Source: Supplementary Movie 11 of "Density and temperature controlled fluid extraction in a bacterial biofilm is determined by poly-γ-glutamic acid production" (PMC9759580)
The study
The authors place a 3 µl droplet of Bacillus subtilis (NCIB 3610 or mutants derived from it) on MSgg agar, a biofilm-promoting medium, let it dry, and film the early colony biofilm in a temperature-controlled inverted microscope. Drying leaves a denser ring of cells (the 'coffee ring') at the edge of the original droplet and fewer cells inside.

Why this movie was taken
It belongs to a set comparing strains that each lack a component of the extracellular matrix. From the order in the text this strain most likely lacks either BslA (a hydrophobin-like surface protein) or TasA (a fibre protein); the frames do not say which. Brightfield, a single panel with no fluorescent marker, viewed from below through the agar; part of one colony lies at upper right and bare agar at lower left. Temperature is probably 38 °C, not stated for this movie. Printed clock 0 to 478 min, 240 frames, about 2 min apart. Scale bar 500 µm.

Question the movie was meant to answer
How do the edge and the interior of a colony lacking one matrix component change over the first eight hours, where, and when?

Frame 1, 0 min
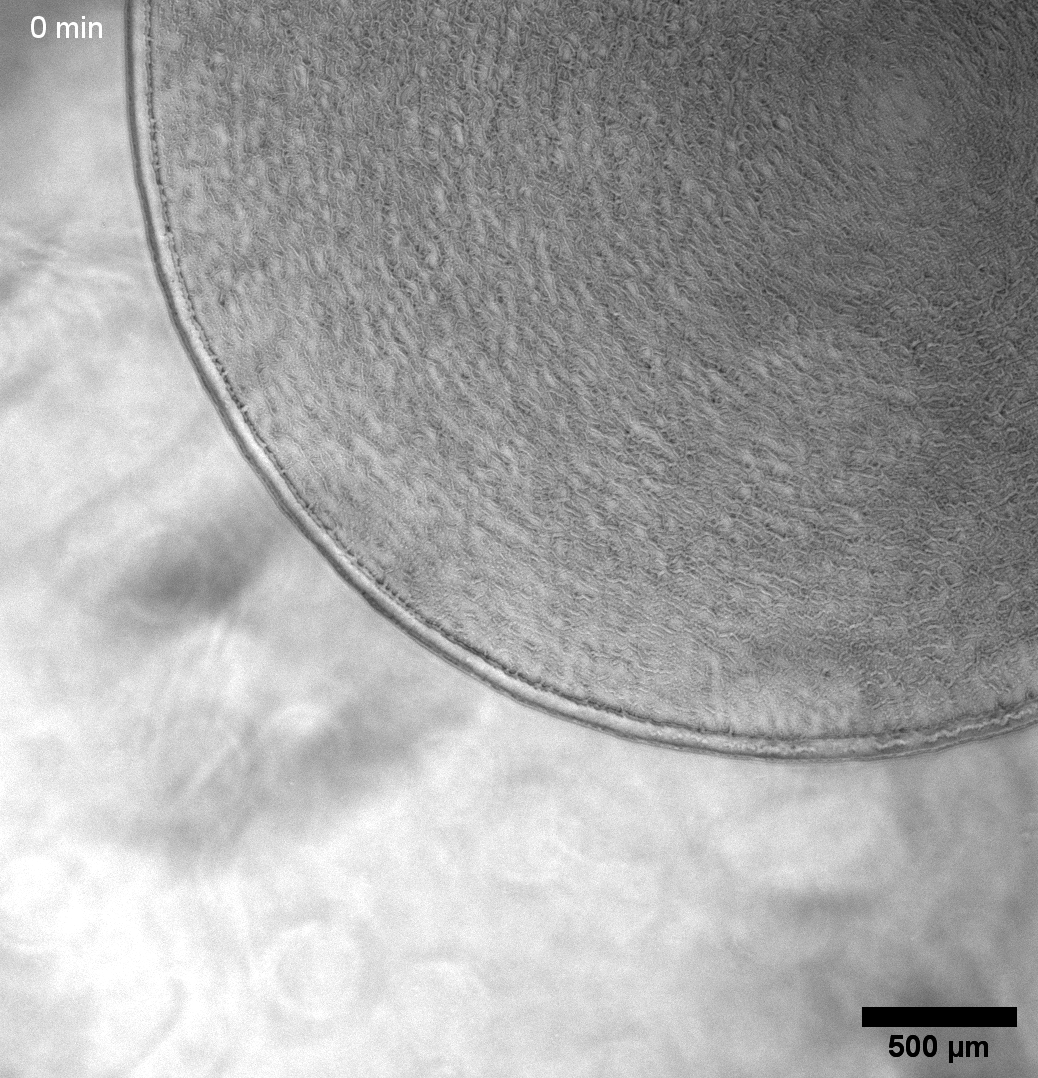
The colony is a founding population of Bacillus subtilis, rod-shaped cells left on MSgg agar when the droplet dried. On this medium, other work shows that phosphorylated Spo0A induces SinI, which blocks the repressor SinR and so releases the matrix genes (PMC10134886); many cells then grow as chains and secrete exopolysaccharide, TasA fibres that link cells, and BslA, which coats the colony with a water-repellent film. Growth then thickens the layer, while water drawn in by secreted polymers, surfactin and, if flagella are active, swarming can carry the edge outward. Removing one component, probably BslA or TasA, tests which of these behaviours need it; exopolysaccharide should still be made.

At 0 min the population is still held where evaporation put it. Outward flow has packed cells into a smooth, continuous coffee ring, roughly 70–100 µm wide, whose sharp border shows no cells advancing onto the agar; the soft shading beyond it is probably the agar or out-of-focus background. Inside, cells form a thinner mat of fine, wavy strands, many running roughly parallel to the rim, more likely deposited clusters or short chains than mature wrinkles, since single cells are not resolved. Contrast reflects cell density and surface relief, so matrix itself is invisible here.

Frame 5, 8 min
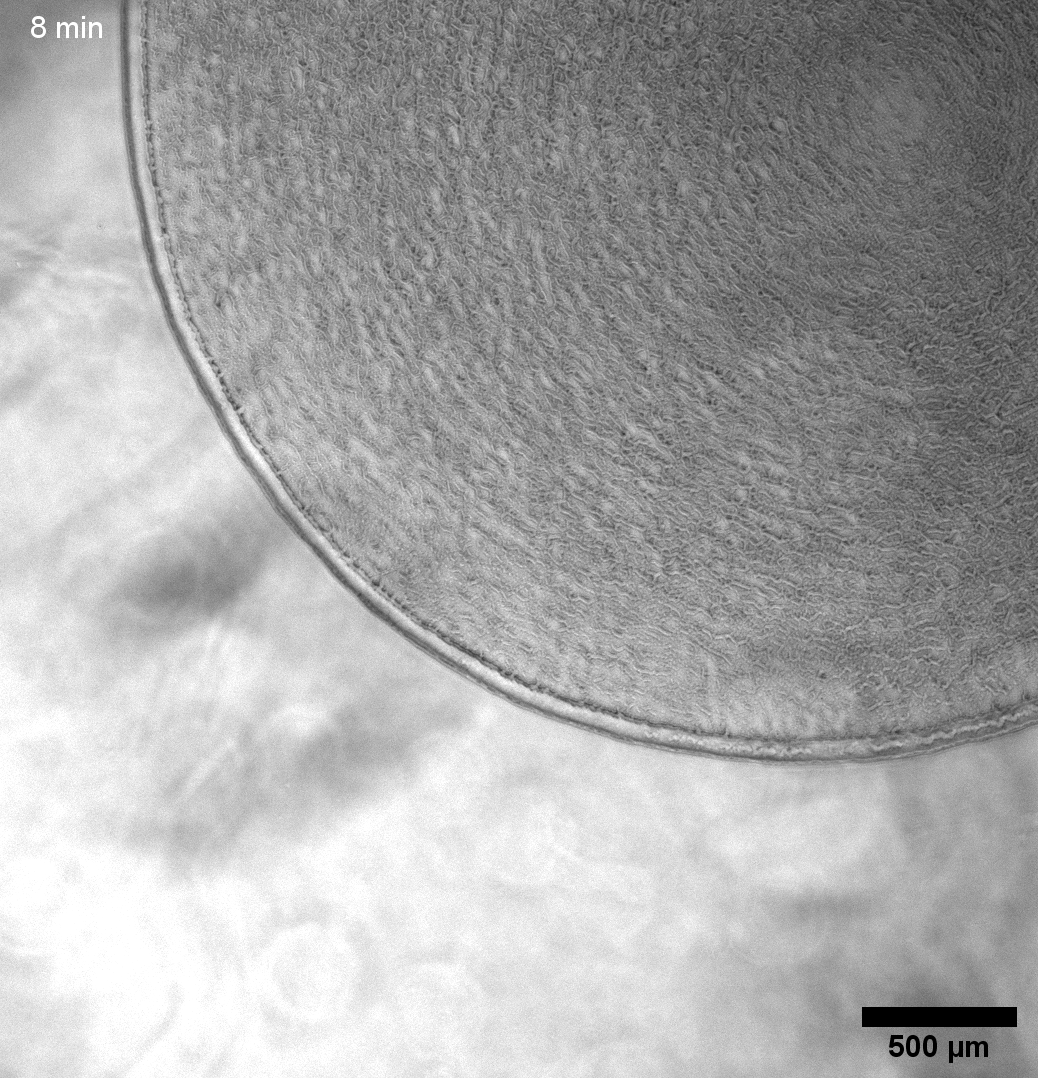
The founding cells remain where drying left them, probably still adjusting to the agar rather than building a new layer. Eight minutes is less than a typical *B. subtilis* division time even in warm, rich medium, so little new biomass is expected, and matrix secreted this early would probably be too little to swell the layer visibly.

The coffee ring keeps its width and smooth outer border, and the same strands persist in the interior mat. Ring and nearby interior shift together by only about 10–15 µm, which fits settling of the agar or stage drift better than cells advancing. No cells flow or stream across the mat, so residual droplet liquid is no longer redistributing them and collective swimming is not evident at this resolution. This stable start gives a baseline for later expansion, but does not yet reveal any effect of the missing matrix component.

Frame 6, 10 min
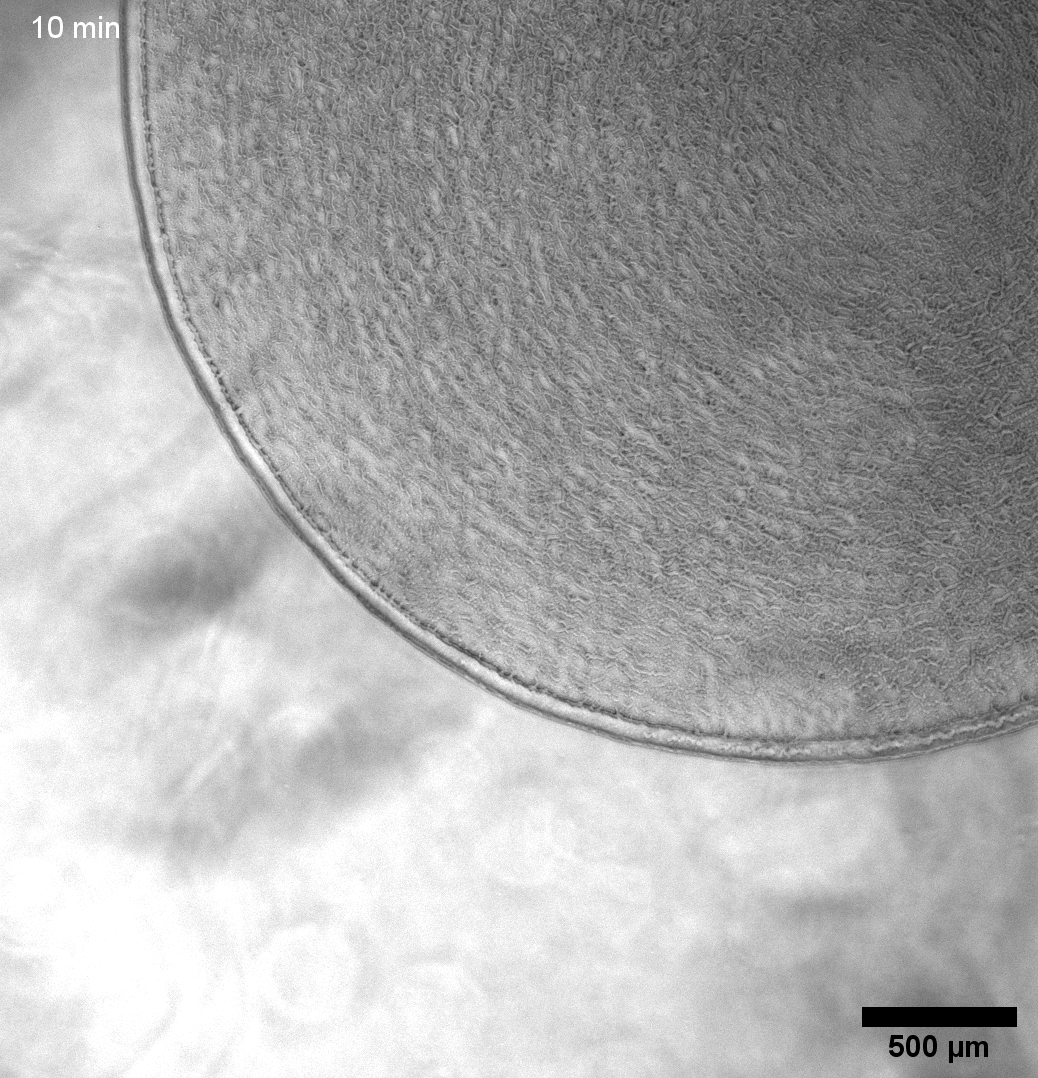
The colony does not visibly change over these two minutes: the coffee ring keeps its width and smooth outer border, individual strands of the interior mat can be matched one to one, and no cells move onto the bare agar. Ring and mat slide together by only about 3–4 µm, which continues the earlier drift of the whole field and is not spreading. Slight differences in the agar beyond the rim are out-of-focus background, not spreading cells or fluid.

Two minutes is only a small fraction of a division cycle, so this stability cannot distinguish cells in lag from cells that have begun to elongate. It does argue against rapid swarming or surfactant-driven spreading, which would probably displace the edge relative to the mat or rearrange the mat even over this short interval. The missing matrix component has no readable effect yet.

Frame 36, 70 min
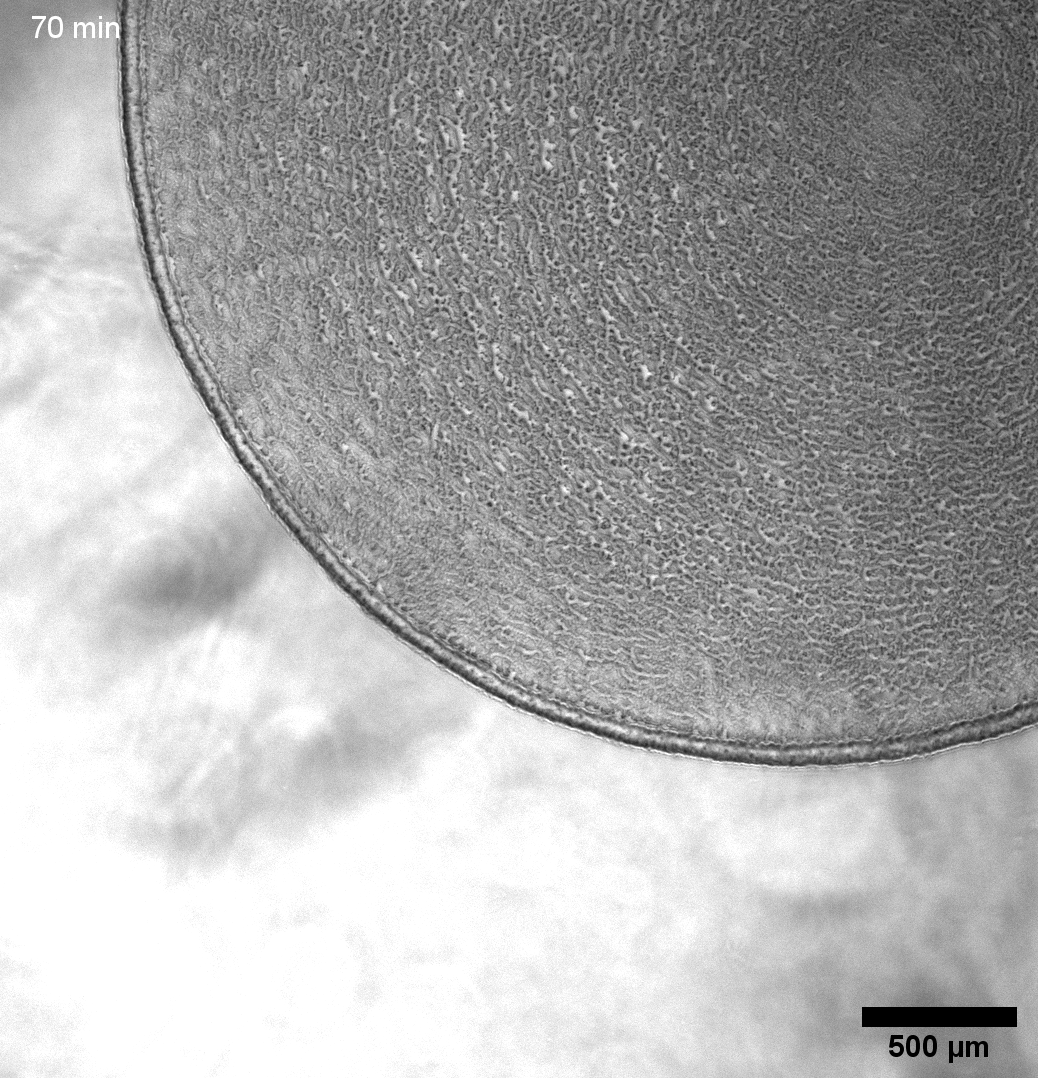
The founding cells are probably leaving lag and building local biomass while the colony stays within its original footprint. The coffee ring turns steadily more granular, plainly so by about 30–40 min, then becomes a darker, more continuous band, as expected if its crowded cells elongate, divide and stack. Once the early drift of the whole field stops, by about 18 min, its outer border moves less than about 10 µm, so growth or swelling is not yet pushing cells across the agar.

In the interior, most clearly from about 50 min, the fine strands coarsen into a network in which smooth, light-transmitting patches open and lengthen between darker, textured areas, strongest between the rim and centre. The features keep their places over 10 min at a time, so cells are not being swept or swimming across the mat. Chains filling the surface until a closely packed, even layer transmits light is the more likely cause, which would make the smooth patches the filled areas; but cells drawn into clumps by adhesion or by a retracting liquid film would look similar. A focus shift could exaggerate the contrast, though the uneven pattern argues against focus alone. Without a wild-type comparison, none of this can be assigned to the missing component.

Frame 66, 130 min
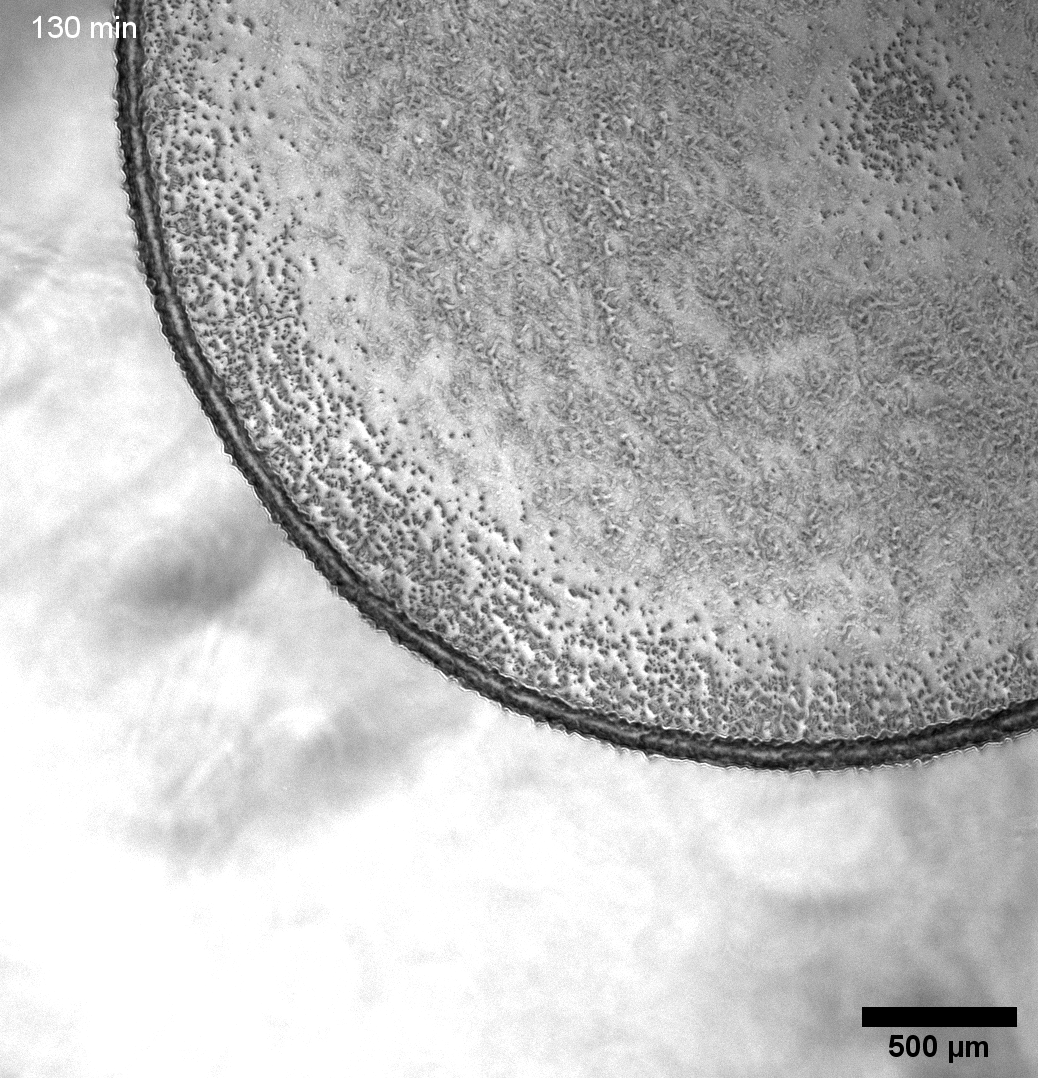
The interior cells appear to be closing into a continuous layer, starting midway between rim and centre. There, the network breaks into isolated dark spots by 100–110 min, and each spot shrinks and vanishes in place, mostly by 120–125 min, while the mat transmits most light. The change spreads both ways, leaving spots in a belt inside the coffee ring and a small central patch. Spots that shrink without moving are most simply gaps or pits that growing cells fill. Water drawn from the agar could also flatten the film, and spots that are clumps could become submerged, because brightfield cannot separate pits from mounds.

In the cleared region, fine, curled strands appear from about 120 min and coarsen by 130 min, probably chains of cells beginning a second layer. They can be matched from one frame to the next, 2 min apart, yet are largely rearranged after 10 min, so the chains grow or buckle and are not swimming freely.

The ring darkens and broadens, as expected from continued growth and stacking, and its border turns finely serrated from about 120 min. Cells bulge outward only about 10–30 µm, so expansion is starting locally, while the interior reorganises much faster.

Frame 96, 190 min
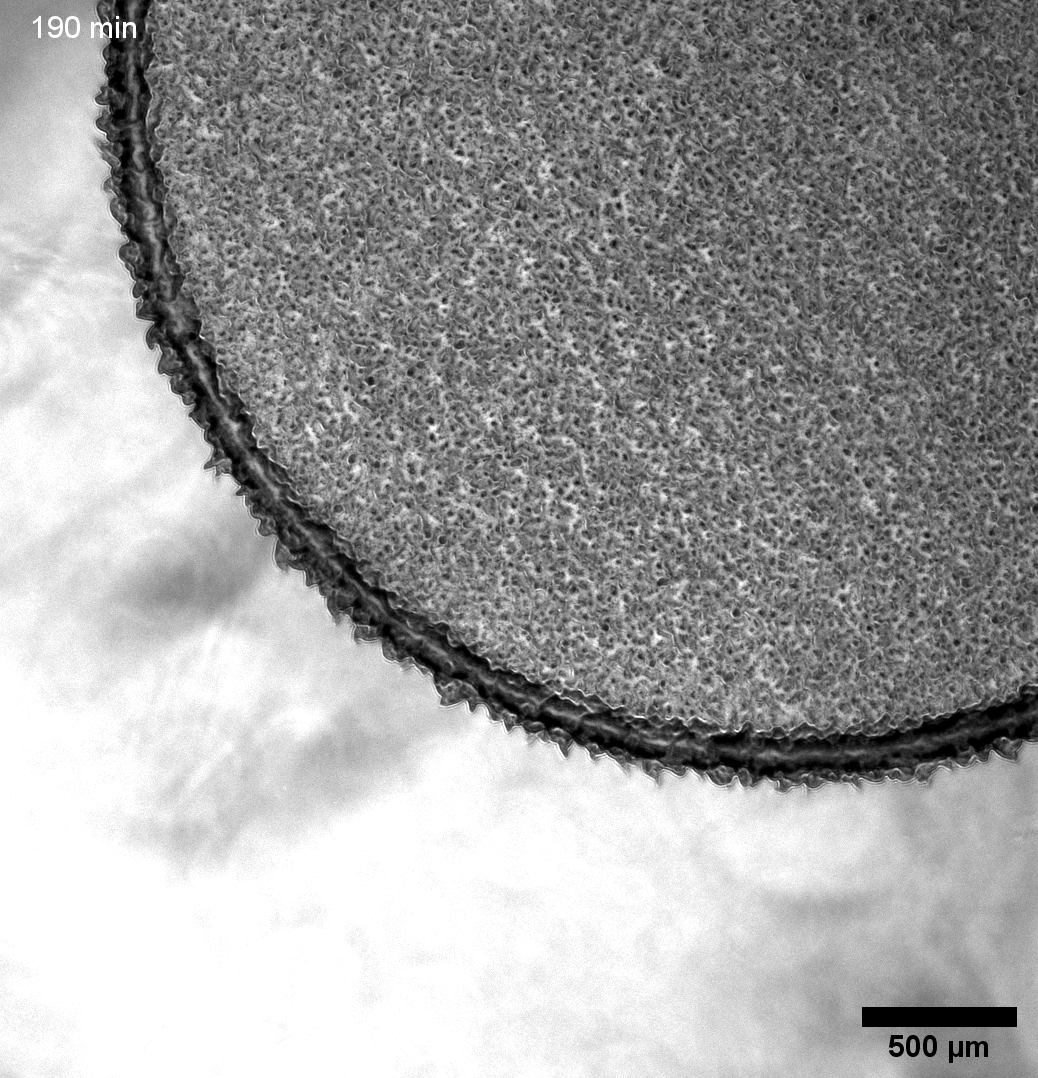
The interior mat is probably thickening layer by layer. Around 140–150 min the area midway between rim and centre, first to lose its dark spots, forms a new network with spots, while the spots left inside the coffee ring and at the centre vanish. The new texture reaches the ring by about 160–170 min, and the interior becomes finer and more uniform by 190 min. A second, weaker rise in transmitted light accompanies it, at about 150–160 min midway and about 180 min beside the ring. This repeat fits cells filling one layer, then growing rafts of the next with gaps between them, and is harder to explain by a single flooding of the film, though only a height measurement could settle this.

The ring's cells push mainly outward. The ring nearly doubles in width to about 160 µm, its inner border moving in by only about 15 µm while its outer edge advances roughly 50 µm, and the serrations coarsen into irregular teeth, probably growing bundles of chained cells that buckle outward. At just under 1 µm/min on average, with brief local bursts near 1.5 µm/min and no smooth front, this looks like growth-driven expansion, not swarming. Without wild type, the teeth cannot be blamed on the missing component.

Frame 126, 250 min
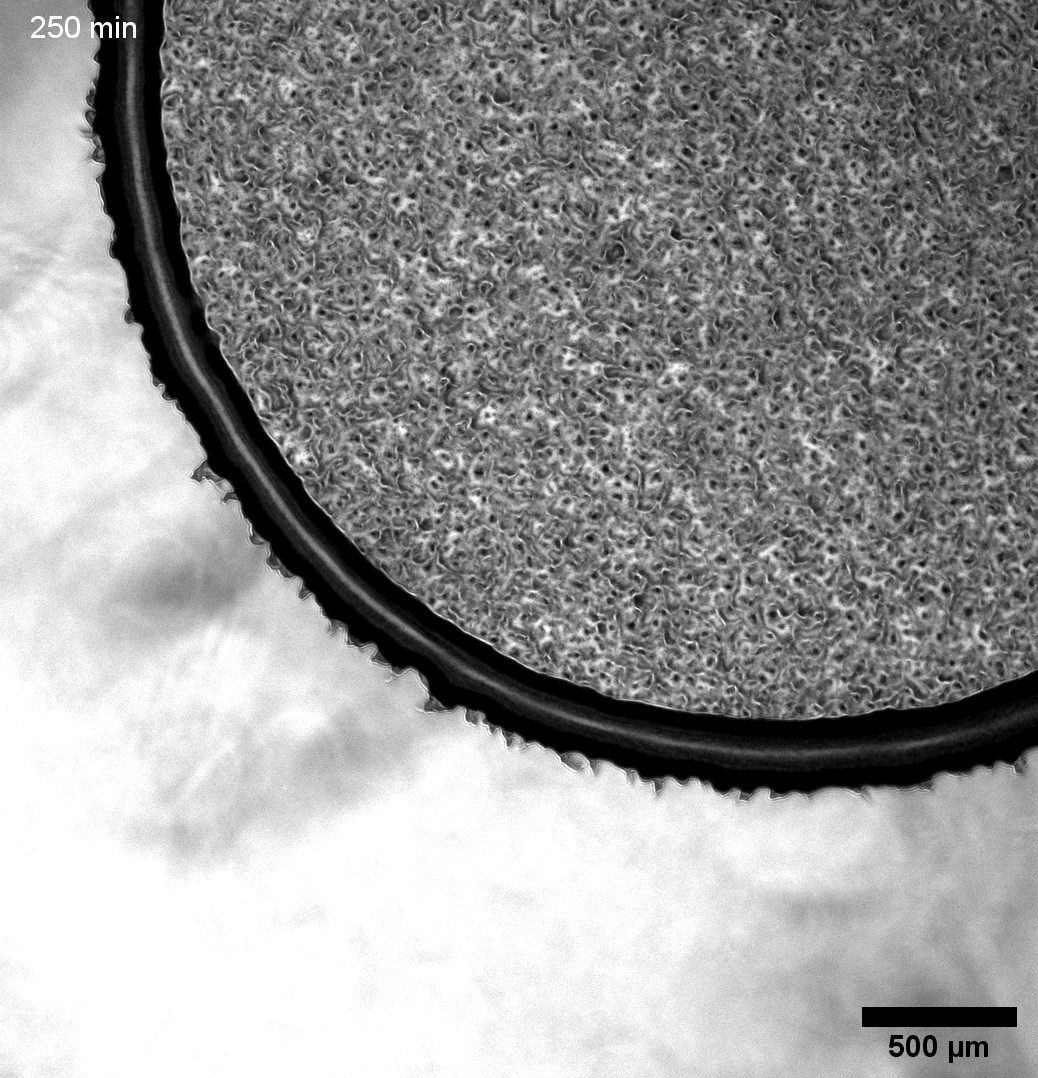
The rim cells are now building a thick, rounded ridge, probably by stacking new growth and drawing water into secreted polymers. In other work poly-γ-glutamate is the polymer that swells the colony, while exopolysaccharide acts mainly as a cross-linker (PMC12934947, a preprint). From about 200 to 220 min the granular coffee ring becomes a smooth band with two dark flanks and a bright central line, as expected if steep sides deflect light and a flatter crest transmits it. The ridge widens to about 230 µm, and its ragged inner border smooths by about 240 min. Surface tension acting on a soft, wet mass could round it this way, though growth pressure alone is not excluded.

Individual teeth persist and advance about 20–45 µm, while the dark ridge behind them advances about 60 µm and shortens the exposed fringe from roughly 55 to 20 µm. The teeth therefore look like a thin, slow fringe rather than the main drivers of expansion. There is still no swarming front.

The interior coarsens into curled strands and scattered spots without another clear wave of clearing. Its cells may be growing into less synchronous layers or buckling, which weakens a strict layer-by-layer cycle.

